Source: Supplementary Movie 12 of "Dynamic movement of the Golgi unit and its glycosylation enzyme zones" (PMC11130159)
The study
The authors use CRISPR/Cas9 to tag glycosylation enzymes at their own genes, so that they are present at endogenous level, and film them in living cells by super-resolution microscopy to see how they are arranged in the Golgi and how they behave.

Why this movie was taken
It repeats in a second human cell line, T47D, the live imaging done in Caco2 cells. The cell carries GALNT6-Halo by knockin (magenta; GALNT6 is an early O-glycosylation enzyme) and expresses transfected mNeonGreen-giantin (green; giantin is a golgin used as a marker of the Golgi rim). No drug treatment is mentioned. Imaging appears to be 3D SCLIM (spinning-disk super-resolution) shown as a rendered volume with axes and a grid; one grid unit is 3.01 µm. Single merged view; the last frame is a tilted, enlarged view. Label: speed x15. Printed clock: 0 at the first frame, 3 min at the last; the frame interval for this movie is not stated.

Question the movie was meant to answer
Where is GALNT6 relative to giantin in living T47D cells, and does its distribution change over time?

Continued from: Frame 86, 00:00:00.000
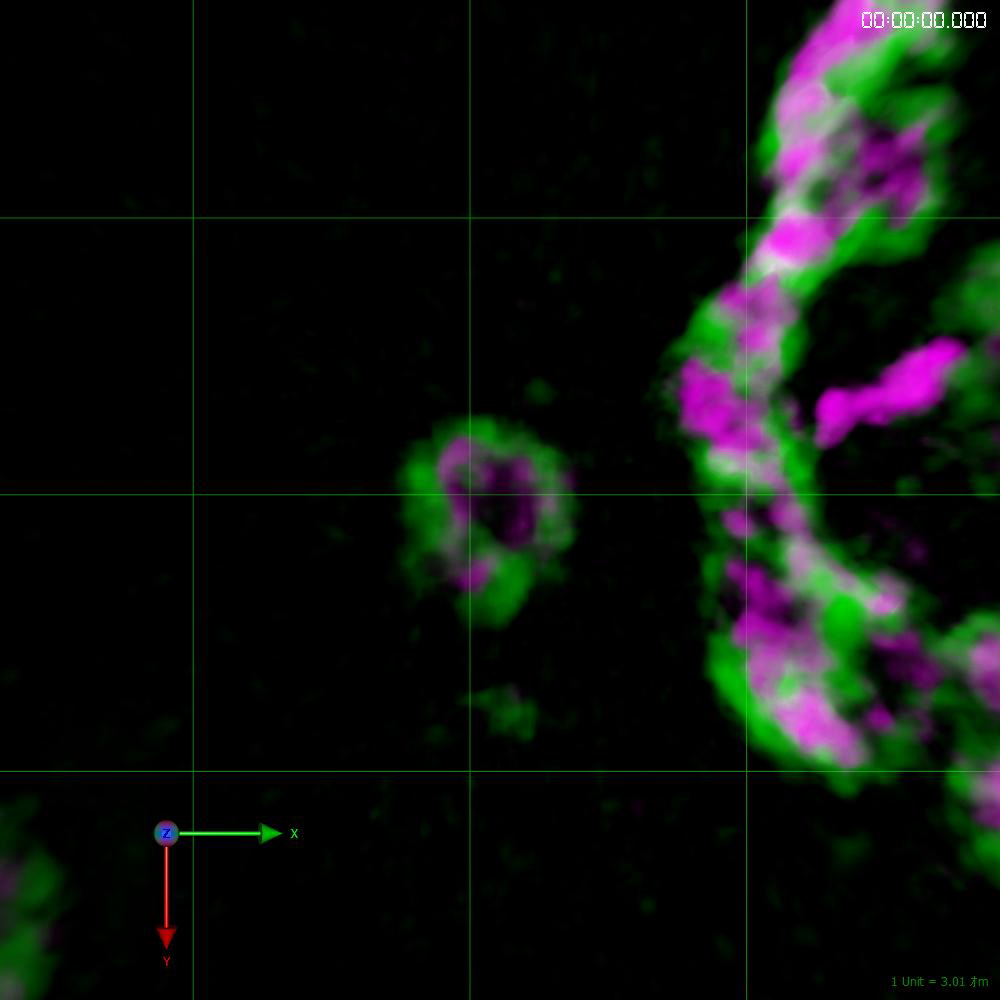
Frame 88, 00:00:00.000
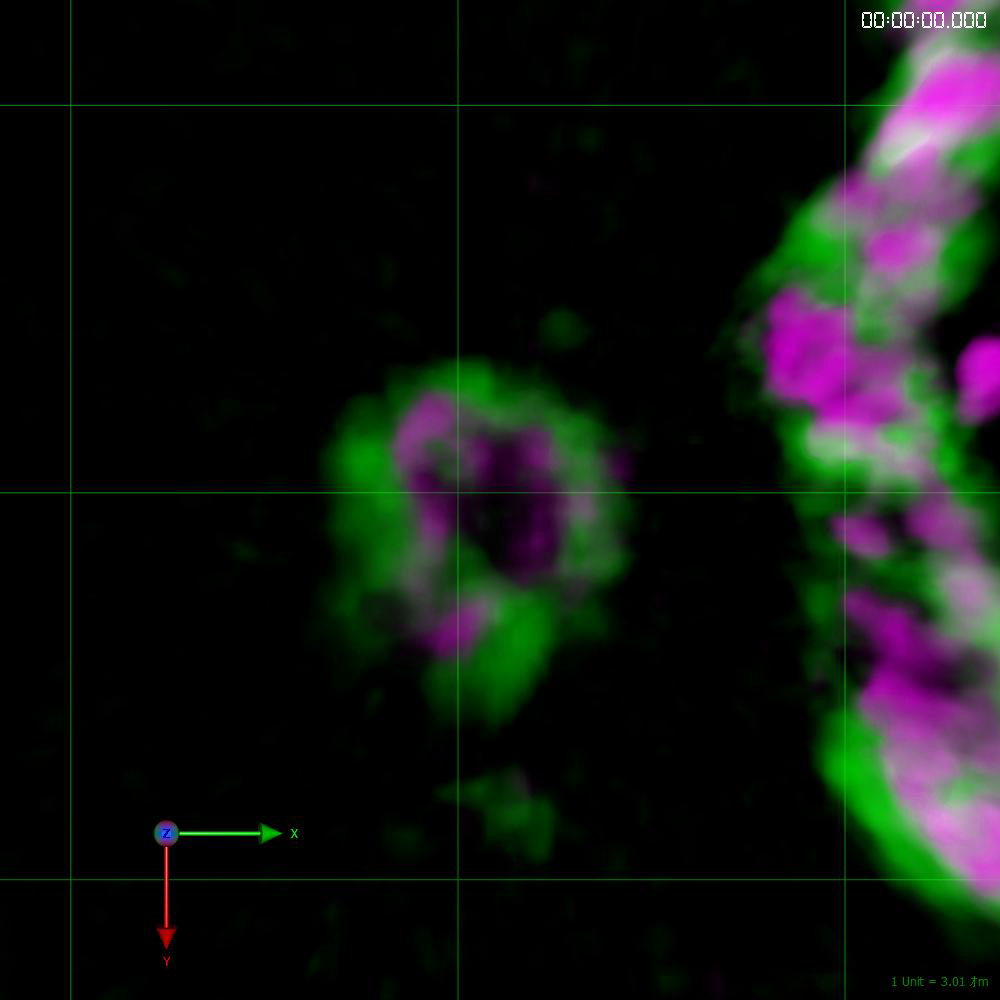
The Golgi remains at its starting moment, and the closer view sharpens the arrangement of the two proteins without showing any membrane or enzyme movement. In the round element, GALNT6 forms an uneven lining inside giantin: it is stronger along the side away from the ribbon and in a patch near the giantin-rich tail, and dimmer on the ribbon-facing side. Some faint GALNT6 reaches into the giantin-poor centre, so that centre is low in enzyme rather than clearly devoid of it. This fits a rim golgin around an inner enzyme zone, probably in a curved or perforated cisterna. Super-resolution of drug-dispersed mini-stacks in other cells found the same plan: enzymes as a central disc or inner ring within a giantin ring (PMC6294550).

Along the ribbon, GALNT6-rich patches alternate with stretches where both proteins overlap, and giantin borders much of the outer edge. Such overlap could be shared membrane or layers stacked in depth.

Perspective now enlarges the element more than the grid; in the full view it spans about 1.8 µm.

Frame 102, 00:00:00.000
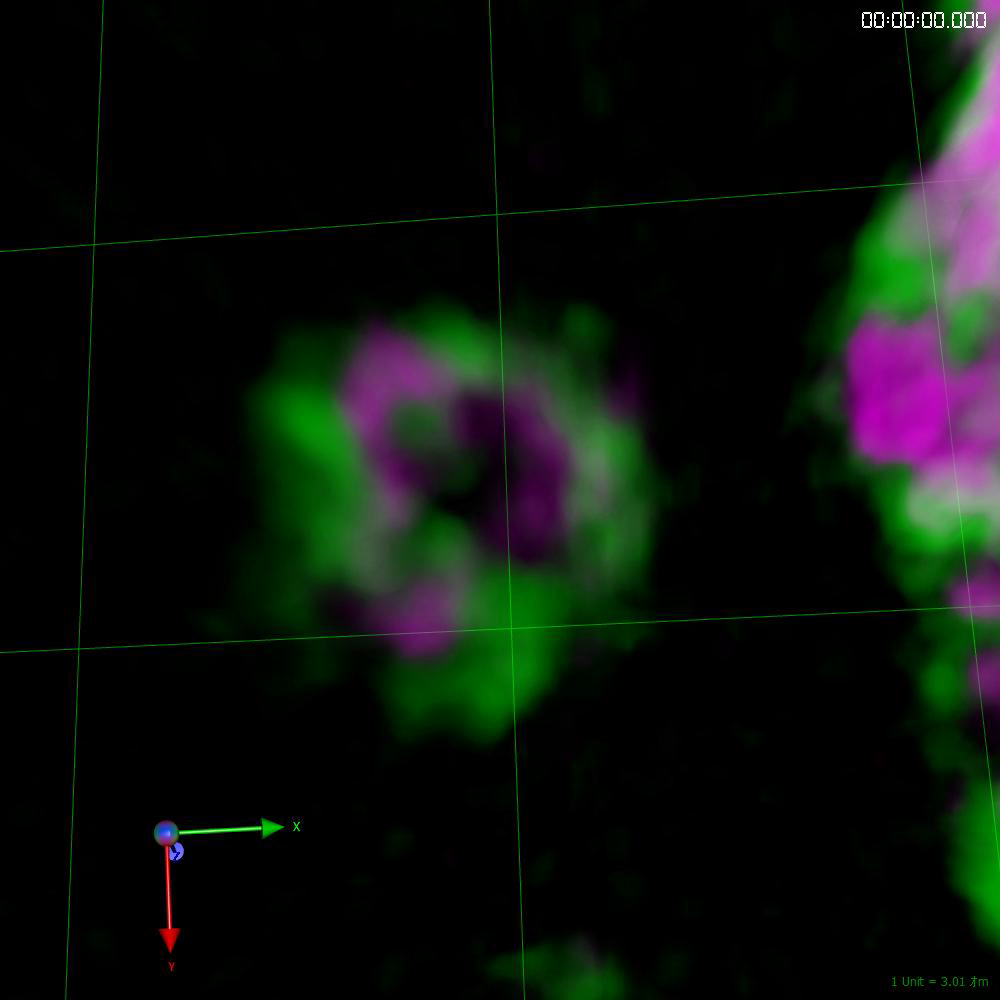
The Golgi is still at its starting moment, and the authors' caption now names the round element a Golgi 'unit' to be seen from another angle; no membrane or enzyme movement is involved. So far the tilt is only about 12°. GALNT6 still lies mainly inside giantin, and the poorly labelled centre stays open, so the nested arrangement survives a first small change of view, which is only weak evidence about depth. A curved or perforated cisterna, or a small stack of them, would fit.

The giantin rim is less uniform than a simple ring. The strongest GALNT6 lobe, on the side away from the ribbon, reaches outward between two giantin-rich stretches, and a small giantin patch lies inside that lobe. The two proteins therefore probably occupy interleaved zones, not a strict rim and lining. A giantin spot that looked detached now meets the rim, and a tiny GALNT6 spot remains just outside it; either could be a nearby vesicle or a tubule, and the tilt alone cannot show whether they connect.

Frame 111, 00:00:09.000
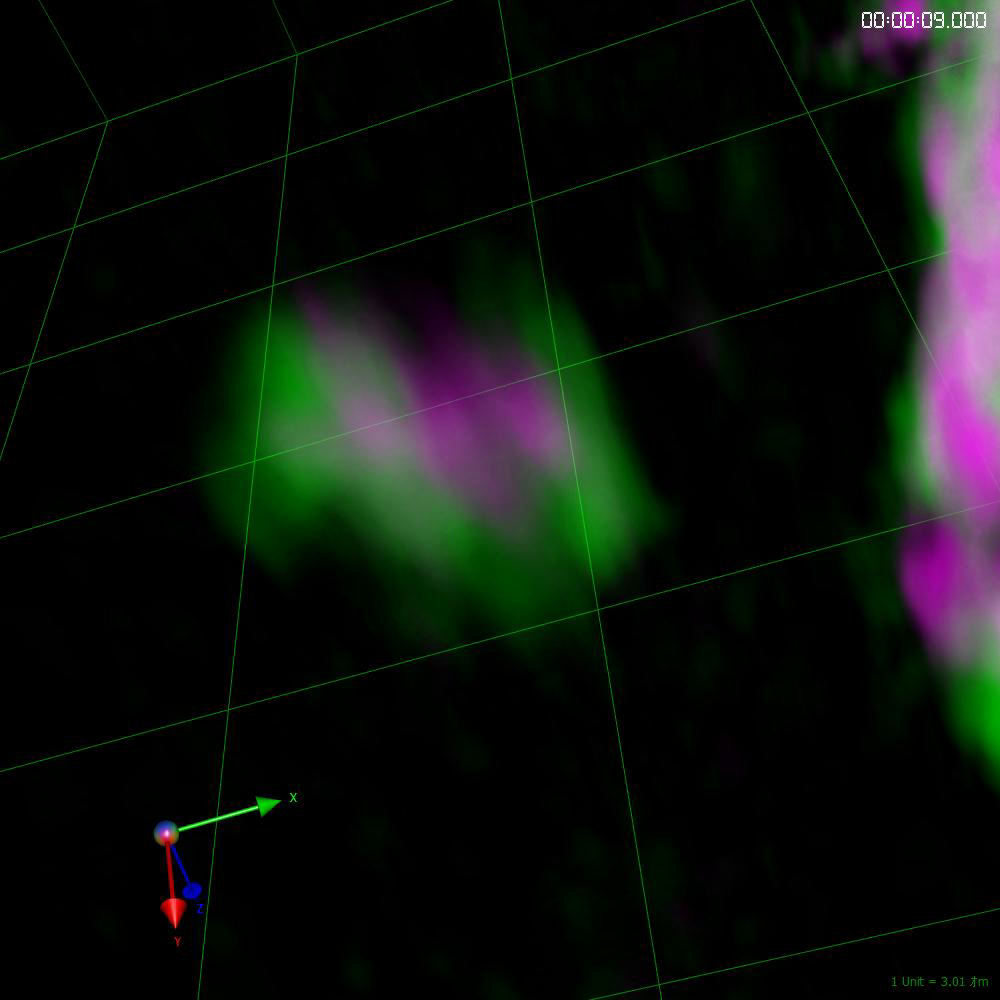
The Golgi's clock is running again, now seen obliquely through the same three minutes, and the round unit keeps giantin on its outer flanks while its dimmer GALNT6 shifts between them. The view finishes tilting at time zero, at roughly 45°, and then holds still, so later changes are not caused by viewpoint. GALNT6 starts as two inner bands, the stronger one away from the ribbon. By 3 s that band reaches deeper into the giantin-bearing wall, and by 9 s it overlaps giantin more while GALNT6 has become more prominent in the middle. Enzyme moving within continuous membrane or a bending cisterna could do this, but part is probably noise: in this weak structure GALNT6 detail is hardly reproduced from one 3 s time point to the next, whereas in the bright ribbon it is.

In the ribbon, the large GALNT6 patch facing this unit shrinks to a smaller lump by 9 s, as an enzyme-rich stretch brightens above it. The tilt stretches structures along depth, so it supports giantin outside GALNT6 but not a reliably open centre.

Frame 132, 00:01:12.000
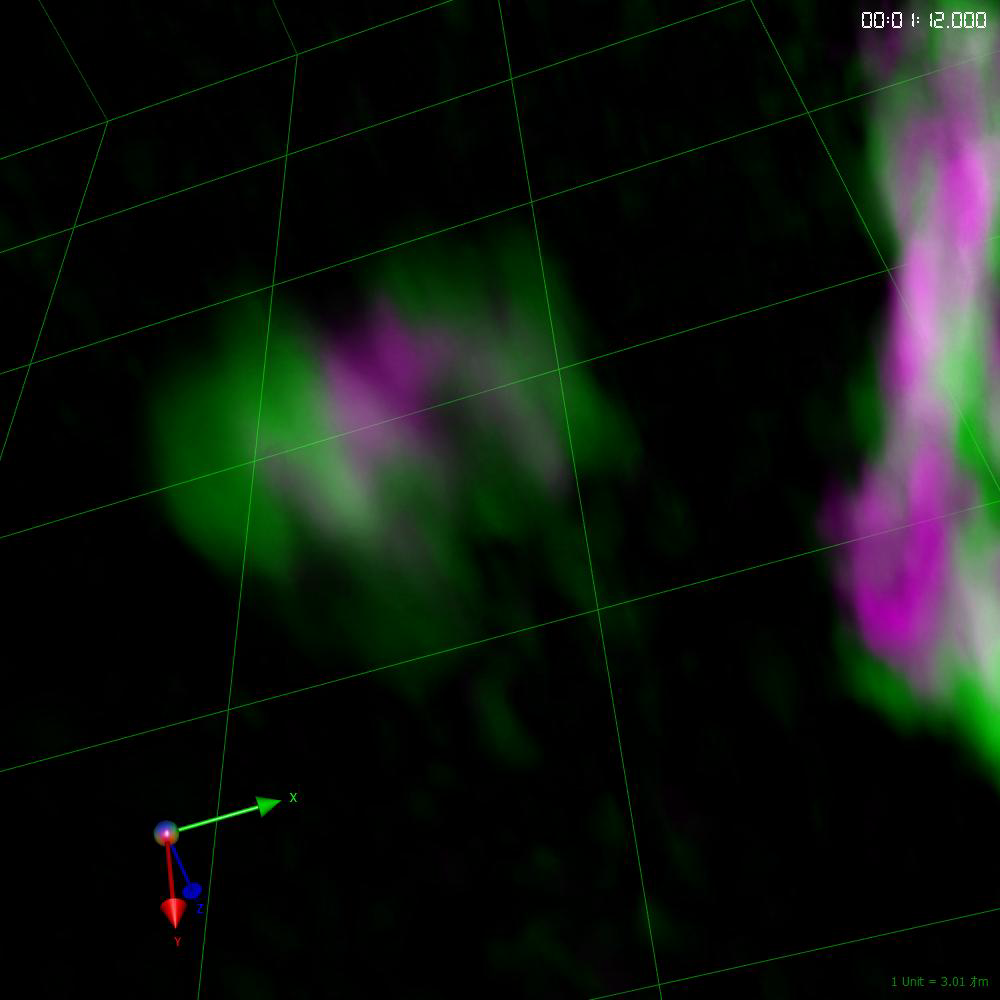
The round unit keeps its overall plan for another minute while GALNT6 goes on fluctuating inside it. Giantin stays on both outer flanks throughout, but the enzyme appears as two bands at 21 s, gathered toward the middle at 30 s, in two bands again at 1:03, and by 1:12 mostly as one patch with a faint band on the ribbon side. This back-and-forth shows no steady delivery or export. It could be enzyme moving within a bounded membrane or the cisterna flexing, but in so dim a unit successive time points agree too little for enzyme to be followed from one band to the next. Giantin on the ribbon-facing flank has dimmed by 1:12, which could be rim remodelling or that edge turning away.

The facing ribbon patch has regrown by 21 s, so its shrinkage at 9 s was brief. It then persists as a GALNT6-rich, giantin-poor lobe with giantin along its outer edge, and by 1:12 its interior is less even, with the enzyme in two strands. Here the signal is strong enough to trust: a local enzyme zone lasts about a minute while the ribbon's finer GALNT6 pattern is largely reshuffled within about 20 to 30 s.

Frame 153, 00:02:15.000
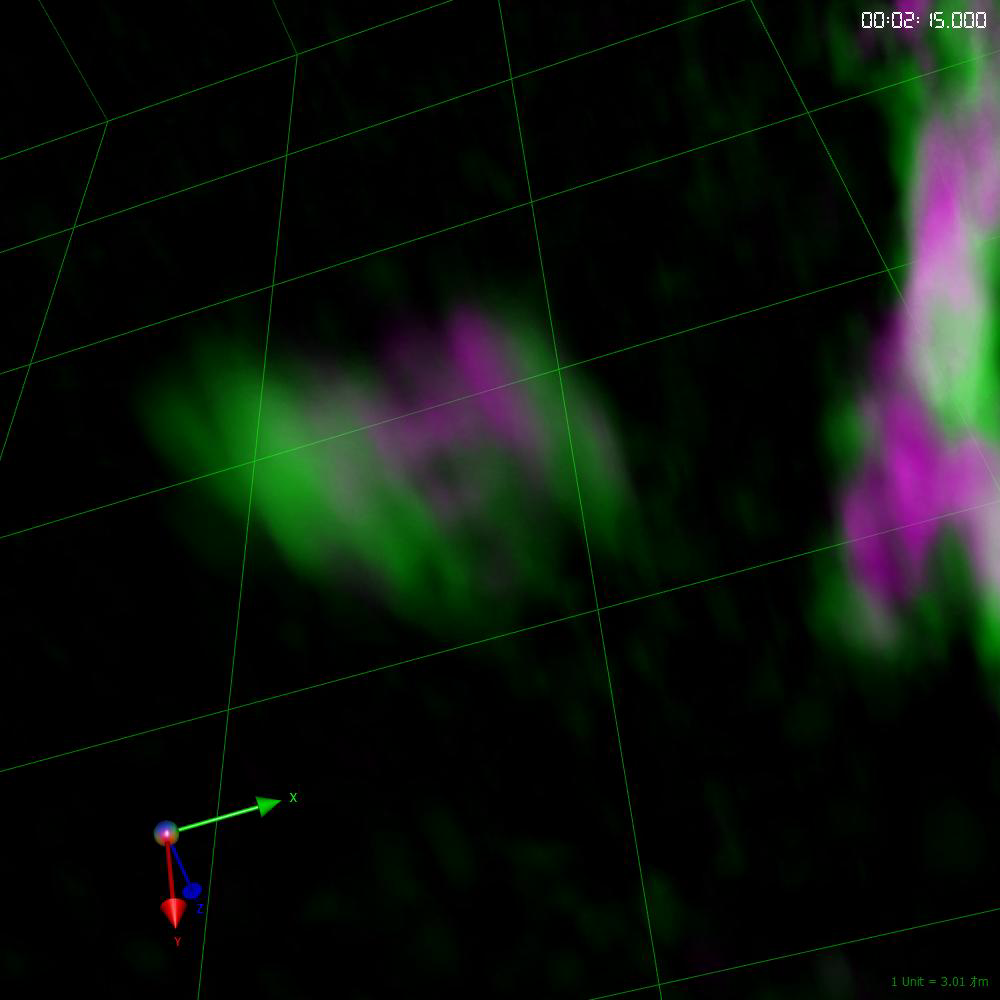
The two Golgi elements keep giantin outside GALNT6 for another minute, while the enzyme zones within that border keep changing shape. In the round unit, GALNT6 spreads into an arch by 1:21, is weak and streaky around 1:30, gathers between the giantin flanks by 1:45, and at 2:15 is strongest near the ribbon-facing flank. Its return to near its early brightness by about 1:57 shows that the dip was not permanent loss or bleaching, although GALNT6 is slowly fading across the cell; a flexing or turning cisterna, or enzyme moving within it, would fit. The ribbon-facing giantin is a distinct strip again by 1:45 but stays dimmer than at the start, by more than the cell's general fading, so that edge has probably turned or lost some giantin.

The ribbon lobe fills in by 1:21, its two strands merging, and stays enzyme-rich through 1:54. Its GALNT6 then draws back from the tip, leaving a mixed, giantin-bordered end at 2:03, and by 2:15 a gap divides the lower lobe from neighbouring ribbon. The cisterna may be forking or opening a fenestration, but tilting could look the same.

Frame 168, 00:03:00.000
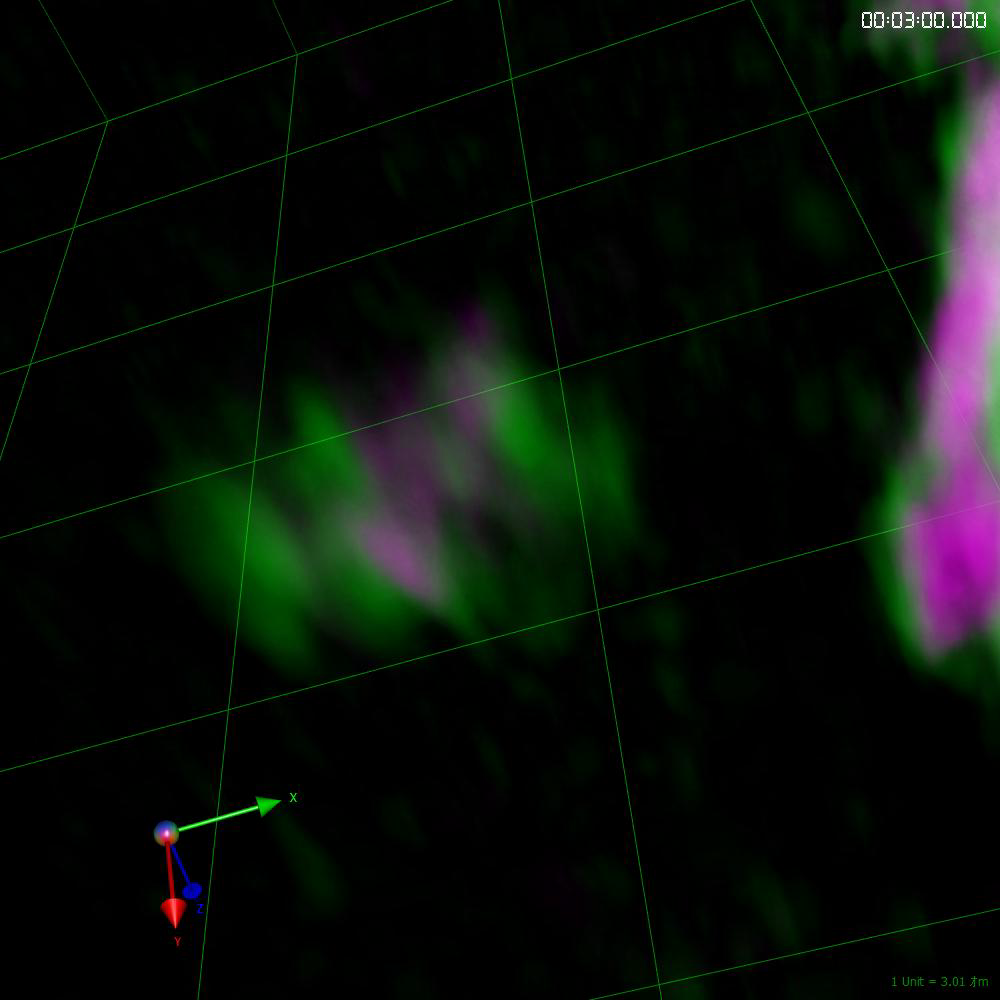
The ribbon lobe closes its gap and becomes a continuous enzyme-rich zone again, so the opening at 2:15 was not a lasting fork. At 2:21 GALNT6 surrounds a small hole; by 2:30 it fills a rounded core inside giantin. By 2:39 core and upper ribbon form one GALNT6 band, which persists to 3:00 with giantin along its outer edge, as the lobe shifts away from the round unit. A transient fenestration sealing, or separate cisternae joining, would fit, but so would membranes turning into overlap.

The round unit changes its giantin as well as its enzyme. GALNT6 is in two patches at 2:21, a dimmer central band at 2:39, two patches again by 2:45, and a weaker slanted band at 3:00. From about 2:33 the far giantin flank dims by roughly a third, and from 2:42 it shows as separate layers, merging briefly at 2:48. Seen from above earlier in the movie, over these same seconds the unit is no longer circular but oval, about 1.9 by 1.3 µm. A disc-like stack turning or folding is therefore the likeliest reading, ahead of giantin spreading along the rim. Over three minutes, zoning outlasts each zone's shape.

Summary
The Golgi passes cargo through cisternae whose resident enzymes add sugars. GALNT6 starts mucin-type O-glycans, and giantin marks cisternal rims. At time zero, GALNT6 occupies patches and bands mostly inside or beside giantin along a curved ribbon and its satellites, including a round Golgi unit about 1.8 µm across where giantin encloses an uneven GALNT6 ring. Over three minutes the ribbon and larger satellites stay near their places while the enzyme zones reshape; in the ribbon the fine GALNT6 pattern is largely reshuffled within about 20 to 30 s. A GALNT6-rich rod beside the ribbon joins it as a thin bridge at about 1 min, breaks by 1:21, rejoins briefly at 1:27, reconnects at 2:27, is a rod again at 2:36, and links once more at about 2:51. Its element loses nearly nine-tenths of its GALNT6 signal by 1:33, regains about half by 2:36, then loses more than half of that. This may be enzyme exchange through tubules, but tilting could mimic it. In the tilted view the round unit keeps giantin outside GALNT6, but its enzyme is too dim to follow from one 3 s time point to the next; late on it turns oval and its giantin splits into layers. Enzyme zoning therefore persists as a pattern while individual zones change, probably by movement within bounded membrane, cisternal turning or flexing, or both.

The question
GALNT6 lies mainly inside, beside or between giantin-rich membrane, with partial overlap rather than a matching distribution. The full and close views at 0:00 show this best, especially the round unit, and the roughly 45° view supports it. It agrees with enzymes forming discs or inner rings within giantin rings in dispersed mini-stacks of other cells (PMC6294550), and with the Caco2 movie of the same study, where GALNT6 lies largely within golgin84. The distribution does change: compare 0:00, 1:33 and 2:36 in the ribbon's neighbour, and 0:00 with 2:36 in the central element. The movie answers location fairly clearly for this cell, and change over time only partly, because enzyme flow cannot be separated from membranes bending or turning. GALNT6 signal also fades by about 30% over the three minutes, probably by bleaching, so only changes larger than that count. Giantin is added by transfection, and since giantin levels alter Golgi connectivity (PMC6732663), the number of separate elements may not be natural. With one cell and one enzyme, the movie cannot show whether other enzymes occupy different zones.

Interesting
First, the repeated giantin-poor GALNT6 bridges between ribbon and neighbour could be tubules that carry enzyme while rim golgins stay behind. I am moderately sure the links appear and break, and unsure of continuity: the ribbon's stub gained less than half of what the neighbour lost. Photoactivating GALNT6 in one element, with a luminal or membrane marker, would test for transfer.

Second, small GALNT6 spots with little giantin, such as the two near the far element at 2:36, may be carriers recycling enzyme, or fragments and out-of-plane tips. Confidence is low. Imaging them with COPI and Rab6, then acutely removing COPI, would test this.

Third, giantin in the round unit changes from two flanks to several layers by 3:00, while its far flank dims by about a third and the unit seen from above becomes oval. A stack turning or folding explains all three, and in the Caco2 GALNT6 movie a unit likewise goes from ring to bar and back; rim remodelling remains possible, and bleaching alone is too slow. Endogenously tagged giantin with cis and trans markers, followed by correlative electron microscopy, would separate these.

